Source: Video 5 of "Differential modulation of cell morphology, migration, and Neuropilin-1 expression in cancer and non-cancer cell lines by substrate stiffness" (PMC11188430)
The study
The authors culture human tumour and non-tumour cell lines on polyacrylamide hydrogels of three stiffnesses (0.15, 3.43 and 80 kPa), coated with poly-L-lysine, and compare cell shape, membrane protrusions, migration and expression of the receptor neuropilin-1.

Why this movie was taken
It belongs to a set of six time-lapse movies of HPrEC (normal prostate epithelial) and PC-3 (metastatic prostate cancer) cells on the three gels. The file has no caption or label; from its place in the set and the look of the cells it is most likely PC-3 on the 3.43 kPa gel, chosen to resemble normal prostate tissue, but cell line and stiffness are not certain. Cells are untreated and had been on the gel for 48 h. Single panel, phase contrast, no fluorescent marker. The methods give one image every 20 s for 2 h 30 min, which fits the 449 frames. No clock or scale bar is printed.

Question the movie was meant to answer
What kinds of membrane protrusion do single cells make on this substrate, do these change over time, and do the cells move?

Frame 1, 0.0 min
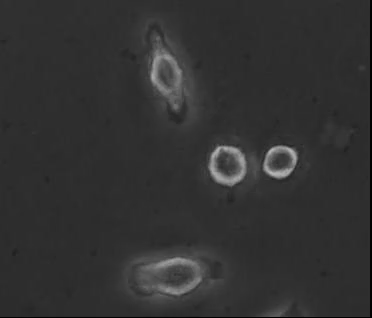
These are single adherent epithelial cells, most likely PC-3 prostate cancer cells on a gel about as soft as normal prostate, though neither is certain. In such cells, branched actin growing against the membrane pushes out thin lamellipodia, while myosin contraction pulls on adhesions and pressurises the cytoplasm, which can drive blebs where the cortex is weak. Poly-L-lysine holds cells mainly by charge, so integrin grip probably depends on proteins adsorbed from serum or secreted by the cells. A soft gel yields under traction, which often limits spreading. The movie asks which protrusions the cells make, whether they switch type, and whether protrusion becomes net movement.

After 48 h the cells are in different states. One is a bipolar spindle, its thick body tapering into thin, phase-dark lamellae at both ends, so it has no clear front. Another has a broad lamella, still filled with cytoplasm near the body, at one end and a smaller, thin one at the other, suggesting polarity, but direction cannot be read from one frame. Between them, two neighbouring cells are round, thick and strongly haloed. The larger has only a narrow, faint, dark foot on the side facing the two-lamella cell, and the smaller has slight bumps on its outline. They may be poorly attached, or recent daughters of a division; this frame cannot decide. A fifth cell is only partly in view.

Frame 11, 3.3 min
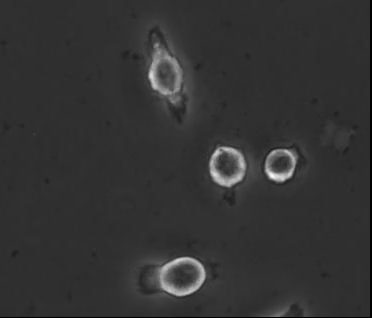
The cell with the broad lamella is contracting: its thick cytoplasm is drawn back out of that end into the body, which becomes compact and oval. Most of this happens between about 1 and 2.3 min. The lamella shortens and narrows but stays as a thin, flat sheet, and the small opposite lamella shrinks to a faint remnant. Actomyosin tension has probably outrun adhesion, perhaps helped by the yielding gel. Entry into mitosis could also round a cell, but nothing here shows it. A focus change sharpens the halos, but cannot explain the retreating edges.

The round cells are not inert. The smaller one extends a thin, dark lamella on the side away from its neighbour, and the larger one's narrow foot broadens a little, so weak attachment need not mean inactivity. The spindle reshapes both end lamellae, yet neither wins. Protrusion has not yet produced clear migration.

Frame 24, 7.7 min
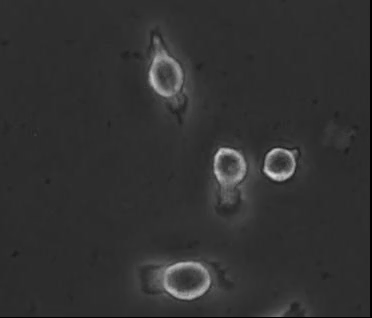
The larger round cell is starting to spread from one side, in two steps. Its foot first widens as a thin, dark sheet until about 5.3 min, probably by branched actin growth. From about 6.3 min thicker cytoplasm enters the foot, and by 7.7 min the body has narrowed into a pear shape with a broad neck. The sheet probably gripped the gel before myosin-driven pressure or traction moved cytoplasm in. No separate rounded blister appears, so a lamellipodium fits better than a bleb, and the body has hardly advanced.

The contracted cell regrows the lamella that had nearly vanished, and its body shifts slightly that way, stretching the older lamella, whose far edge barely moves. That edge is probably still attached, so this may be an early tug-of-war or polarity change. Renewed protrusion also makes mitotic rounding less likely.

The smaller round cell loses its dark lamella, keeping a small pointed projection, while the spindle's ends narrow without moving its body. Protrusion alone does not commit these cells to migrate.

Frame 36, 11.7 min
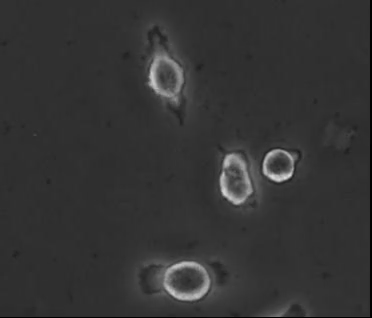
The larger of the two neighbouring cells turns its foot into a small forward shift of its body. By 8.3 min thick cytoplasm has filled the foot as a smooth, rounded lobe, replacing most of the thin sheet. The cell passes through an hourglass shape, then the lobe gains volume as the original body narrows. The waist fades instead of pinching through, so this is not division. The rear edge creeps forward only a fraction of a body diameter, leaving thin dark remnants that may be adhesions or retraction fibres.

The rounded lobe suggests that myosin-driven pressure followed the lamellipodium, so I would soften the earlier preference for a pure lamellipodium. The front also withdraws slightly, leaving only small projections, so the cell has redistributed its mass more than it has migrated.

The two-lamella cell's body stays put between fluctuating sheets, so its tug-of-war has not resolved into movement. The spindle spreads one end and tapers the other without advancing, and the smaller round cell keeps only its short projection.

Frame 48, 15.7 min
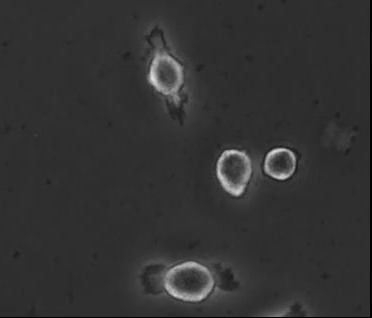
The larger of the two neighbouring cells abandons its elongated shape. It stays a blunt column until about 14.3 min, with a small rounded bump, perhaps a bleb, briefly visible at one corner. Then, within about 1.5 min, the end nearer the two-lamella cell shortens and tapers while the opposite end widens into a compact pear. Cytoplasm has probably been squeezed back as cortical myosin contracted and that end lost its grip. The opposite edge barely moves, so this is mainly recoil, not a stride, and the absence of a persistent waist further argues against division.

The two-lamella cell extends its smaller lamella by roughly a quarter of a body length, with a ragged edge that suggests uneven actin growth. Its body stretches slightly that way while the other lamella holds, so the tug-of-war continues. The spindle's lamellae fray and narrow without clear migration, and the smaller round cell nearly resorbs its projection, showing how short-lived these protrusions are.

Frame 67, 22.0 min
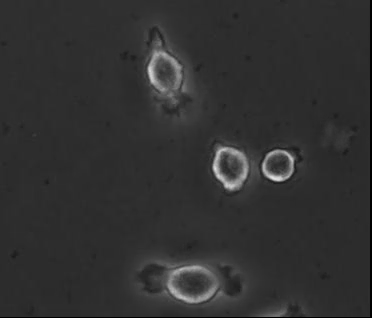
The larger of the two neighbouring cells finishes its recoil and then probes from new sites. Its tapered end is pulled in by about 17 min, leaving it nearly round, probably because cortical tension dominates once that end is released. A small projection then appears on the side toward the spindle, begins to fill by 20 min and narrows again by 22 min. Meanwhile, at the end it had just retracted, a smooth, thick bump rises from about 21 min, possibly a bleb, though a small pressure-filled lobe looks the same in phase contrast. With two competing sites, its body moves very little.

The two-lamella cell's lamella nearer the fifth cell advances slightly and its body shifts roughly a tenth of its length that way, stretching the other lamella, whose outer edge still holds. The tug-of-war may be starting to tilt. The spindle pushes thicker cytoplasm into the end facing the neighbours, and that lamella becomes a short, ragged fan, without body movement. The smaller round cell re-extends its lamella away from its neighbour, so this site is used repeatedly.

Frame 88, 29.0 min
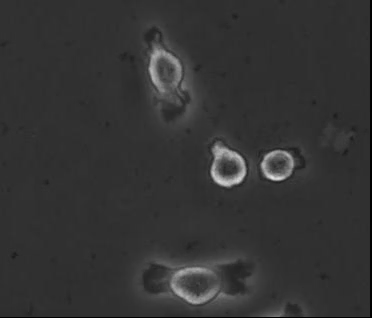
The larger of the two neighbouring cells settles its competition between sites. The bump facing the two-lamella cell is resorbed by about 25 min, and from about 26.7 min the projection toward the spindle fills into a thick knob with a thin, dark rim. Thin protrusion before filling again suggests actin-led extension followed by pressure-driven flow. The bump lasted between 3 and 4 min from its first pointed tip, somewhat longer than the 10-30 s of growth and 1-2 min of retraction typical of blebs [PMC4632591], so a small filled lobe is at least as likely. The body scarcely moves.

The two-lamella cell tilts further toward the fifth cell. That lamella advances by roughly a fifth of a body length, fastest after 26.7 min, and the opposite outer edge, which had held, now withdraws slightly. The body follows only marginally and bulges to one side of a taut edge linking the lamellae, probably reflecting tension between two attached ends.

The smaller round cell fans out, narrows and rebuilds its lamella at the same site, while the spindle's ragged fan becomes a more continuous sheet. Neither body advances, so protrusion remains faster than migration.

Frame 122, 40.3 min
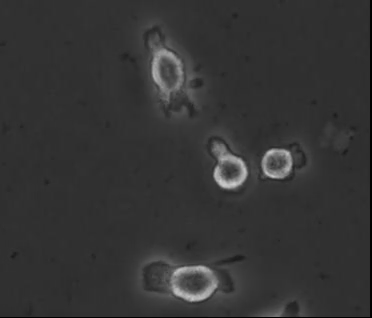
The two-lamella cell stops its advance toward the fifth cell and gives back part of it. That lamella peaks near 31 min, and the body stretches into it by 32.7 min. The body then recoils by about a tenth of its length and rounds to an oval as the sheet splits and withdraws, leaving one thin, straight process, probably a retraction fibre held by a surviving adhesion. Even so, the body stays roughly a quarter of a length closer to the fifth cell than just after its first contraction, so the slow tilt in its tug-of-war did yield a small net step. By 38.3 min a smoother, shorter lamella has grown beside the process, implying renewed actin assembly, while the opposite end holds and broadens.

The spindle's end facing the neighbours breaks up into finger-like processes, then two short prongs. They could be actin-bundled protrusions or strands left by uneven retraction; phase contrast cannot separate these.

The larger neighbouring cell's knob thins, then refills into a longer neck by 40.3 min. Its tip scarcely advances while the body shifts slightly away, so this is not forward migration. The smaller cell shrinks and rebuilds its lamella; its squarer outline suggests several attachment points.

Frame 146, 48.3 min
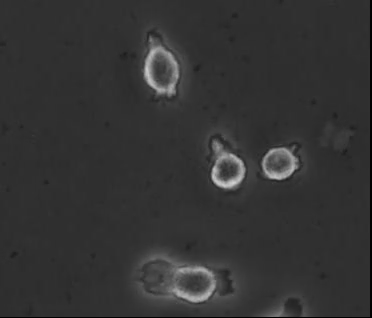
Retraction now outweighs protrusion at several sites, although the cells keep some footholds. The spindle draws in its two prongs by about 43 min, leaving bright, thick knobs at their base. Its side process also thins and withdraws, and the body becomes broader and more oval. Contraction probably pulled cytoplasm back as weak adhesions let go; the body's slight shift away from the neighbours looks like recoil.

The larger neighbouring cell reverses its earlier sequence: its thick neck widens and flattens into a thin sheet by 44.3 min, then frays and narrows to one prong. The tip stays nearly in place, so actin-led and pressure-filled forms can probably interconvert at one site. The smaller cell rebuilds its lamella only as short, ragged projections and rounds up.

The two-lamella cell loses its straight process by 44.3 min, as expected if the last adhesion released. Its opposite lamella broadens and becomes less phase-dark, suggesting thickening as cytoplasm enters, but the body barely moves.

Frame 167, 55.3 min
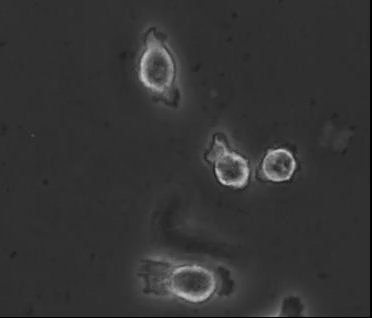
Protrusion restarts where retraction had just won, which suggests these sites stay primed for actin assembly. The spindle regrows a thin, dark sheet at the end that had withdrawn its prongs. It spreads by about 52 min, then narrows toward one side as thicker cytoplasm enters its base. The body does not follow this sheet. It shifts a little further away and does not spring back from its recoil, so since about 43 min it has moved roughly a fifth of its length toward the opposite end, whose process also fills. This looks like a small step away from the neighbours, not the elastic recoil alone that I suggested.

The larger neighbouring cell adds a side lobe to its single prong. The two merge into a broad, filled foot by 52-53 min, which narrows again and ends as an uneven two-lobed sheet. Its body edges sideways across the line of the foot, toward its neighbour, by roughly a tenth of its diameter. The smaller cell retracts its repeatedly used projection at about 54 min, and a small dark fringe becomes clearer on the side facing its neighbour.

The two-lamella cell reverses its recent thickening: its lamella away from the fifth cell splits into fingers by 50.7 min, then forms a squared, streaked sheet. The streaks could be actin bundles or tension folds. Its outer reach largely holds, suggesting persistent adhesions.

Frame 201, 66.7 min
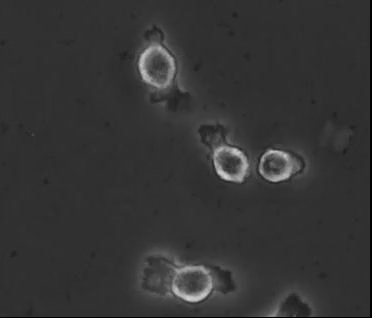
The larger neighbouring cell runs another cycle of thin sheet, filled neck and thin sheet, this time with a small gain. Its two lobes merge, and the foot lengthens toward the spindle by 61 min, then fills into a smooth, tapering neck by 63 min. Within the next 4 min thick cytoplasm drains back, leaving a flat, squared lamella. The tip stays forward, and the body has moved roughly a sixth of its diameter that way, so adhesion probably turned some contraction into traction.

The smaller cell makes short, ragged projections, nearly loses them by 64.7 min, then extends a dark-rimmed tab at its usual site that fills into a smooth lobe by 66.7 min. The shape is bleb-like, but the growth takes over a minute, slower than the 10-30 s usual for blebs [PMC4632591].

The spindle widens its lamella toward the neighbours into a forked fan without following it. The two-lamella cell rounds its body between broad sheets. Its streaks fade by about 59 min, but from about 60 min one fine line again runs from the sheet away from the fifth cell into the body, so a fold or fibre re-forms there. The fifth cell's visible lamella widens, so its protrusion is also active.

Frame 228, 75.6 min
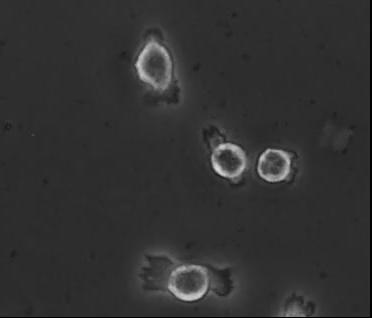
Contraction wins at two sites over this interval, but the cells quickly rebuild. The smaller neighbouring cell's smooth lobe is fullest near 67.3 min and collapses to a spiky tip by 68.7 min; a short-lived bump then appears on the side facing its neighbour near 70 min. The outline turns round, later squarish, and a short, ragged fringe returns at the usual site by 75.6 min. Collapse within about 1.5 min matches the 1-2 min of bleb retraction [PMC4632591], though a collapsing filled lamellipodium is still possible.

The spindle spreads its fan until about 70 min, splits it by 71.3 min, then loses most of its reach within 1.5 min, probably as weak adhesions failed together. It replaces the fan with a compact sheet while its body recoils slightly away.

The larger neighbouring cell narrows its squared lamella to a tongue but keeps the tip anchored. Its body rounds and edges slightly toward it, a small further gain, while a small projection forms at the rear.

The two-lamella cell's body shifts about a tenth of its width away from the fifth cell, between sheets that hold. Thick cytoplasm enters the visible lamella of the fifth cell by 71.3 min, without clear advance of its edge.

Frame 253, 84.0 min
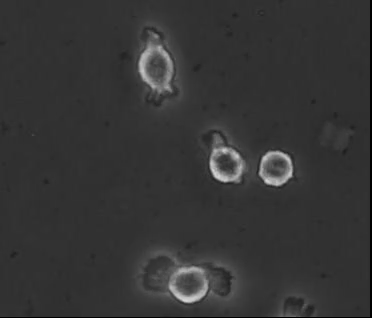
The larger neighbouring cell pivots about its foot, so the traction I inferred earlier has not become sustained migration. Its foot cycles from a two-lobed sheet through a narrow, filled neck and a broad thin sheet near 82.6 min, then refills by 84 min, but the tip withdraws slightly. The body swings mainly sideways, away from the smaller cell, by about an eighth of a diameter, and the gap between the neighbours widens. A grip at the foot with looser anchoring under the body would allow this.

The spindle redistributes activity between its ends. Its sheet toward the neighbours splits into two lobes, holds until about 82.6 min, then shrinks to short prongs, while the opposite end extends and fills with thick cytoplasm. Contraction at one end may be feeding the other, though independent local cycles would look the same; the body barely moves.

The smaller cell loses its fringe, briefly regrows a corner fringe around 81-83 min, and rounds again. The two-lamella cell smooths its ragged lamella into a rounded sheet without shifting its outer reach. The fifth cell withdraws thick cytoplasm, leaving thin, cleft lobes.

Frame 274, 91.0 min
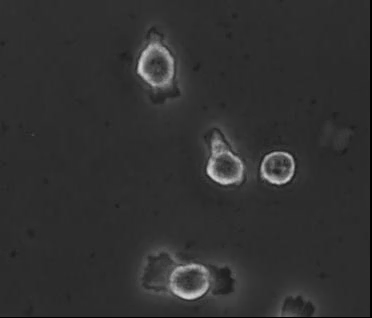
The spindle swings activity back to the end facing the neighbours, supporting coupling between its ends, though independent cycles remain possible. The short prongs there become a continuous, squared sheet by 88.6 min, while thick cytoplasm drains from the opposite end, leaving a thin spike and then a small, thin tip. The body broadens but hardly moves.

The larger neighbouring cell spreads its foot into a thin, two-lobed sheet by 87.3 min, splits it into fingers, then fills it into a long, tapering neck by 90-91 min. The tip advances slightly while the body shifts slightly away, so the cell stretches between front and rear rather than migrating. Its small rear projection may mark a lasting adhesion.

The smaller cell loses its corner bumps and rounds up, probably as cortical tension evens its outline. Dark internal spots become clearer, but focus could explain them, and they do not establish mitosis. The two-lamella cell roughens the margin of the lamella away from the fifth cell, yet both sheets hold.

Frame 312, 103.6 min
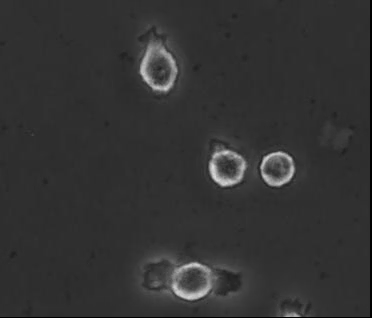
The larger neighbouring cell gives up its stretched shape: thick cytoplasm drains from the neck by 93 min, leaving a thin process that shortens to a prong by 97 min. Meanwhile its body shifts roughly a tenth of its diameter toward the foot, drawing out the small rear projection, then falls back by 101.6 min. The rear probably stayed tethered while front adhesions failed. That projection is nearly gone by 103.6 min, so the adhesion I inferred was not lasting. The foot rebuilds only as a short sheet.

The spindle loses its broad sheet by 95 min, regrows a small fringe, then nearly resorbs it as the opposite end fills and frays. Both ends are active around 97-101 min, so coupling between them is loose at best.

The two-lamella cell extends its lamella toward the fifth cell by roughly a sixth of a body width after 97 min, while the other narrows but keeps its reach. The smaller cell stays round, without dividing. The fifth cell's visible lamella thins into ragged fingers as thick cytoplasm appears behind it.

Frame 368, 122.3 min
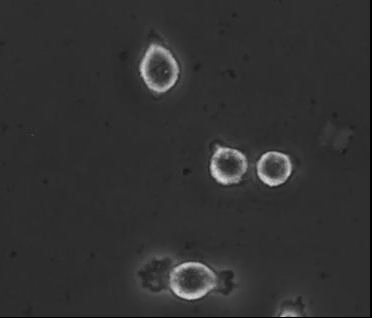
The larger neighbouring cell is rocking on its tether rather than migrating. Its body moves about a sixth of a diameter toward its foot by 113 min, when a small projection appears on the trailing side. It then falls back by about a quarter of a diameter by 119 min, drawing thicker material into the foot, and partly returns as the foot shrinks to a point. A persistent foothold with fluctuating contractile tension would explain this, though weak anchoring of the rest of the body is inferred.

The smaller cell stays round yet drifts roughly a tenth of a diameter toward its neighbour. With no clear protrusion leading it, it may be pulled through hidden contacts or the gel, or simply be loosely held.

The two-lamella cell gives back most of its recent gain toward the fifth cell, while the opposite lamella keeps its reach and turns ragged. The spindle rebuilds narrow sheets, then nearly loses them by 122 min, ending teardrop-shaped without advancing.

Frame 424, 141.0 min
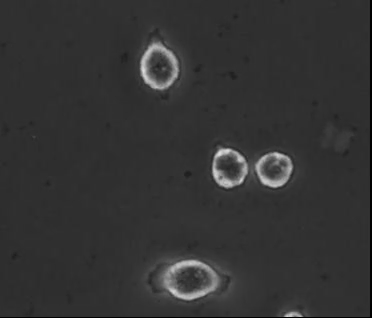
Retraction becomes widespread over this interval. The two-lamella cell keeps ragged sheets until about 125 min, then exchanges them by 131.6 min for short, smooth fringes. The sheet away from the fifth cell, whose outer reach had long held, withdraws by roughly a fifth of a body width, so its adhesions were durable but not permanent. The body also lengthens along the same axis into a lens, probably because cytoplasm fills the base of both sheets while both ends stay anchored. It does not clearly move.

The larger neighbouring cell widens its foot briefly at 125 min, then loses it almost completely by 128.6 min. Its body hardly moves, which weakens my tether idea: hidden contacts beneath the body must also hold it. Only a small projection returns at that corner. The two neighbours may briefly touch: a thin bridge spans their gap near 126 min and the smaller cell points a small tip across it until about 127 min. Overlapping halos could mimic the bridge, but not the pointed outline. It is gone by about 128 min and the smaller cell stays round; its internal ring-like detail comes and goes, probably with focus, and it does not divide.

The fifth cell draws in its fingers by 128.6 min. The spindle keeps cycling a small process at the end away from the neighbours, and a tiny one reappears opposite.

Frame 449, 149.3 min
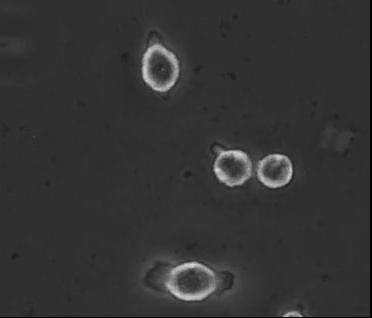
The two-lamella cell recovers from its retraction without choosing a front. Thick cytoplasm occupies the base of the sheet away from the fifth cell until about 146.6 min. It then drains back, and the body shortens by about a tenth while both sheets extend slightly outward. Contraction has probably gathered cytoplasm centrally as actin assembly resumes at both edges.

The larger neighbouring cell restarts its foot at the corner where it was lost: a thin, dark sheet lengthens from about 145 min, and thicker material enters its base by 149.3 min. Its body shifts by about a tenth of a diameter toward its neighbour, and a small point on that side comes and goes between about 142.7 and 146 min. By 147-148 min the halos of the two cells meet, their closest approach in the movie, although true membrane contact cannot be told from halo overlap. The smaller cell stays round, while the spindle reshapes its process at the end away from the neighbours into a narrow lobe.

Across the movie, these cells often switch between thin sheets, filled lobes and fingers at recurrent sites. Many body shifts reverse, and the few that persist are only a fraction of a cell length. The missing step is probably stable, one-sided adhesion, though adhesions were never visible.

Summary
These cells couple two processes: actin assembly probably pushes out thin lamellipodia, and actomyosin contraction then drives cytoplasm into them or pulls them back. The two-lamella cell contracted within 3.3 min, crept about a third of a body length toward the fifth cell by 33 min, kept most of that gain, and then sat between opposing sheets. Two such lamellipodia that coexist without a winner resemble one state of a melanoma model in which they compete for Rac and Rho [PMC5436877]. The larger neighbouring cell filled a foot by 8-12 min, recoiled by 17 min, and set up a new site facing the spindle from about 20 min. There it cycled between thin sheet, filled neck and prongs (55.3 and 91.0 min), swinging about the foot, lost it at 128.6 min and regrew it by 149.3 min. The smaller neighbour rebuilt a lamella at one site, briefly made a lobe near 67 min, and stayed mostly round after about 91 min. The spindle stepped about a fifth of its length away from the neighbours at 43-54 min, alternated activity between its ends and finished with short processes. Displacement stayed small, probably because adhesion never became stably one-sided. No cell divided.

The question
The movie answers this partly. The cells make mainly thin, dark lamellipodium-like sheets (15.7, 55.3, 91.0 min), plus smooth, filled lobes (12, 67 min) and finger-like processes (38, 51 min). Some lobes look like blebs, but those timed here grew over a minute or more, against 10-30 s for typical blebs [PMC4632591], and phase contrast cannot separate filopodia from retraction fibres. Another film of the set shows crowns of small, round knobs that change from frame to frame on spread cells, so frequent blebbing would have been visible; it is absent here. Protrusions clearly change, often within minutes and at the same site. Movement is weak: against fixed marks on the gel, bodies end within roughly a third of a body length of their starts, some of it cytoplasm shifting rather than travel. Four fully visible cells, with uncertain cell line and stiffness, cannot show what this substrate causes.

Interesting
First, protrusion sites seem to be remembered. The larger neighbour regrew its foot at the corner where it had vanished 10-15 min earlier. A residual adhesion or persistent Rac activity could mark the site; in PC-3 cells, local Rac1 activation is enough to induce lamellipodial motility reversibly [PMC4029798]. I am confident of the recurrence, not the cause; paxillin and Rac-sensor imaging would test it.

Second, the two round neighbours end closer together. Their centres lie about a fifth nearer and the gap falls to a quarter of its starting width or less, with a possible brief contact near 126 min. The approach is not steady: they also neared at about 61 min and parted again by 84-91 min. Gel-transmitted traction, a hidden tether or loose drift could explain this. One pair may be chance; bead-based traction microscopy, thin-contact imaging and many pairs on soft and stiff gels would help.

Third, all four cells are less protrusive late on. After about 130 min the thin area around the spindle and both neighbours is less than half of its mid-movie extent, near zero for the smaller one, and the two-lamella cell's falls to about half or less, as their haloed bodies enlarge. Weakening adhesion, light stress or slow intrinsic cycling are possible. I am fairly sure of the shared trend, less of its cause; longer recordings with lower light and integrin-ligand-coated gels would separate these explanations.

